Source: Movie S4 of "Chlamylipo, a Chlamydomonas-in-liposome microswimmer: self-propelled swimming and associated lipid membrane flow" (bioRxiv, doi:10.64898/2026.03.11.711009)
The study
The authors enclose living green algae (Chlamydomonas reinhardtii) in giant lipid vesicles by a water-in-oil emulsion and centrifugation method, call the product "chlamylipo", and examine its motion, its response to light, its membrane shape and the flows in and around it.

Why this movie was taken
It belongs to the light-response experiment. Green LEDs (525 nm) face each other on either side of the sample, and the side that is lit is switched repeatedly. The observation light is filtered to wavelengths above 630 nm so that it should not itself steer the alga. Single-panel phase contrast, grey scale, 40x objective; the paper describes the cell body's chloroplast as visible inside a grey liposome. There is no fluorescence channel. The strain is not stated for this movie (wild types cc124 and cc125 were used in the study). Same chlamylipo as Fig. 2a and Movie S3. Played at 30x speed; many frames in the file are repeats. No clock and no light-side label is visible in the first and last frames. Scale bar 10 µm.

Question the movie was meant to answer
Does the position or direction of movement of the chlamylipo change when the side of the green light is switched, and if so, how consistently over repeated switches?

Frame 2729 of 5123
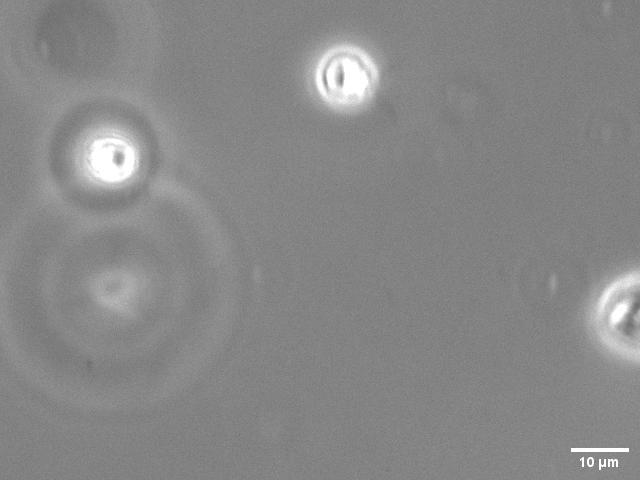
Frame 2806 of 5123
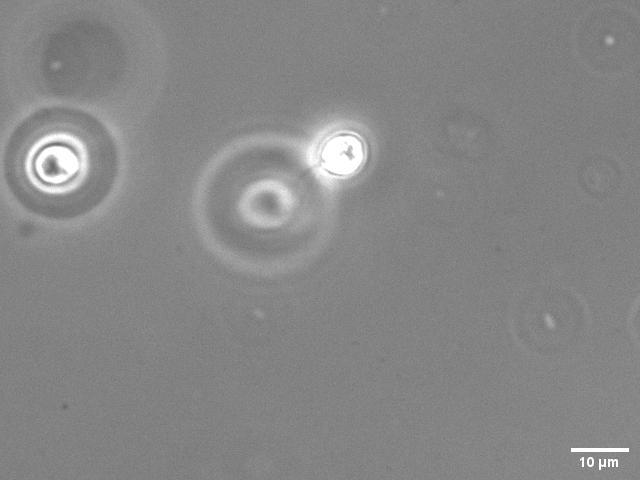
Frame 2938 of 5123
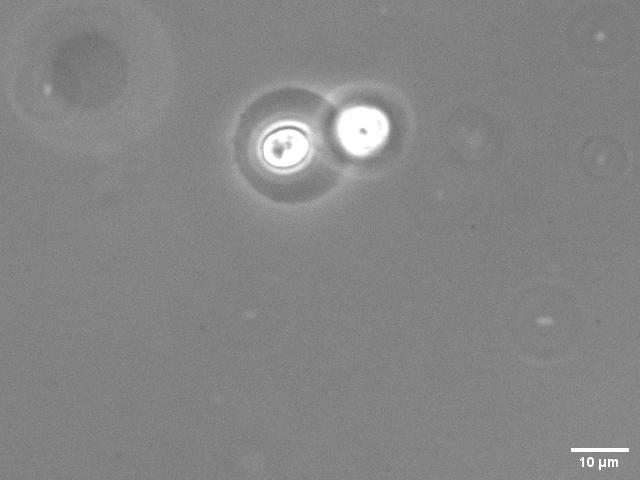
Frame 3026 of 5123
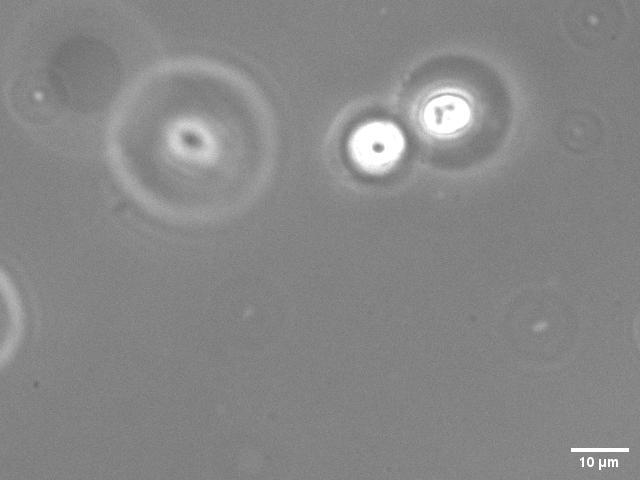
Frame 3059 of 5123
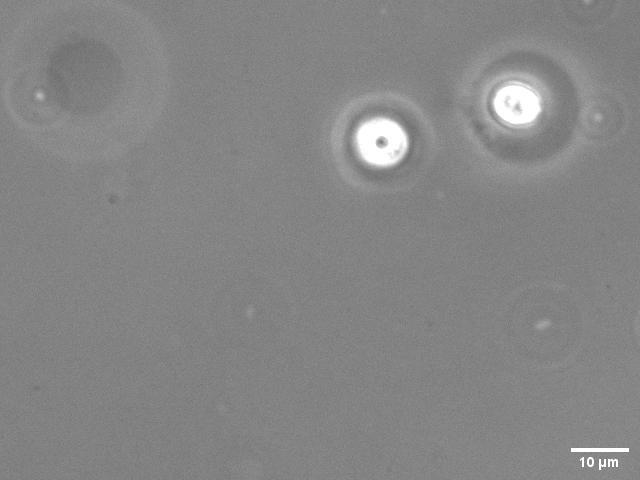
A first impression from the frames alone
Both rim flanks seem to move rearward as the enclosed alga turns. Seen: during a tight turn a dark body just outside the rim swings about 115° from the old rear toward the new rear, while a speck on the opposite flank seems to go the other way round to the same place. An in-plane spin of the whole vesicle would carry both in the same rotational sense. Inference: the membrane may flow as a fluid sheet from the ciliary pole rearward and re-pattern when the cell reorients. That would give a way to pass force outward without shape change. The speck's identity between sightings is uncertain.

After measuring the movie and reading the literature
Liposome's rear debris follows the turning alga
In one liposome carrying a live alga, dark bits gather at the trailing side and swing round when the alga turns, but the claim that another bit went round the opposite side cannot be shown because the available frames are too far apart to follow a bit.

The test this claim most needs, following the speck through turn 9 at fine timing, cannot be run: usable frames are 0.60 s apart.

The first reader saw two marks on a liposome rim go opposite ways round to the new rear as the enclosed alga turned. Half of this is there. A dark body just outside the rim moves clockwise from -5° to -116° between frames 2755 and 2809, behind the swimming rear. The other half rests on one speck in one turn. It is missing at 2764 and 2809, jumps 61° in one step, and stalls about 55-60° short of the rear, beside another vesicle. For three frames a similar spot stays in place, so a single object remains possible.

Movie S3 shows the same chlamylipo at 67 ms. Specks stay at the rim for a median of 0.47 s. Links across 0.6 s could be verified in 3-47% of cases over 18 tracker settings, so a six-step path is insecure; the range is wide and is not a true error rate. In the S3 turn, 26 of 26 detections lie on the rear's own route, though no mark was on the other flank to test counter-motion. In the main movie's mid-turn windows, 19 of 27 detections are on the rear route and 5 on the mirror route, which leaves room for the first reader's view.

What is seen more firmly, in this one chlamylipo, is gathering at the trailing pole: 613 of 848 rim marks lie within 60° of the swimming rear, more than in any of 528 time shifts (maximum 62%), with a majority in 15 of 16 legs. S3 gives 354 of 399. The gathering weakens to 61% after frame 2710, when other vesicles enter. Its cause is untested: drag, attachment and mean membrane flow all fit. A one-way rearward drift was not found near the rear in S3 (8 of 20 tracks rearward), and no usable negative control exists.

The larger inference, that the alga drives membrane flow that passes force outward, is already a main result of the paper. Fig. 4 draws both flanks flowing backward together in one plane and forward in the other; Fig. 5 shows four vortices, and cell-free liposomes show almost none. That is not a steady rearward sheet. Opposed membrane motion around an internal driver is also published for a magnetic particle in a vesicle. Left as new is only the rear gathering and its following of turns, a modest detail.

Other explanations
1. Real two-sided flow of surface marks to the new rear (first reader). For: direction from 2773 to 2782; the membrane is fluid, and Fig. 4 draws flow on both flanks going backward together in one plane. Against: one event, identity untraced, stops short; in the same figure both flanks reverse when the cell rotates by a quarter turn, so no steady one-way sheet; in steady S3 swimming specks were not clearly rearward (8 of 20, 5 of 8, 2 of 2 by distance from the rear). About 0.17.
2. The speck belongs to, or is stirred near, the neighbouring vesicle. For: position, and a dot at r about 72 px, 82° at 2818. Against: at 2773-2800 it is on the rim, r 54-58 px. About 0.12.
3. Towed or tethered debris pulled behind by drag. For: the dark body lies 5-18 px outside the rim and lags the turn. This is compatible with the best explanation and cannot be separated from attachment.
4. Rigid spin of the whole vesicle. For: one sense of motion and similar slope in the S3 turn. Against: short-lived wobbling tracks and domain flow in Fig. 5 and S4. About 0.06.

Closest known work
PMC13333194 (published source; opened at keyword passages): same system and same claim that membrane flow transmits force, with domain tracking at 300 fps; turns and rear debris not examined in what was read.
PMC12931262 (Magrinya et al. 2026; opened at keyword passages): nearest independent work. Defects on either side of a driven internal particle trace vortex-like tracks, local membrane flow rather than rigid rotation. Same principle; differs in magnetic particle, substrate, no living cell or phototactic turn.
Abstracts only: PMC9407364 (bacteria in vesicles, membrane tubes), PMC7892747 and PMC8860840 (squirmer in a drop), PMC4992151 (particle entrainment by free Chlamydomonas).
Left as new: only the rear gathering and its following of turns, in one chlamylipo.

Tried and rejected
Finer timing in turn 9: unavailable. One-way rearward drift of specks in steady S3 swimming: not found near the rear (8 of 20 rearward, median 3.7° away from the rear); 5 of 8 at 30-60° and 2 of 2 at 60-100°, small n. My first '12% lower bound' for linking: replaced by the 3-47% range. Slope averaged within 70° of the axis: partly circular, replaced by the slope without a window. S1 (pf18) as control for rear gathering: immobile and crowded, no swimming rear, so no usable negative control. S13: bright bodies on the trailing side in sampled frames, more than one, not tracked. Whether phase-contrast glare or the cell body biases speck detection around the rim was not separately tested; the time-shift null controls for fixed image directions only.

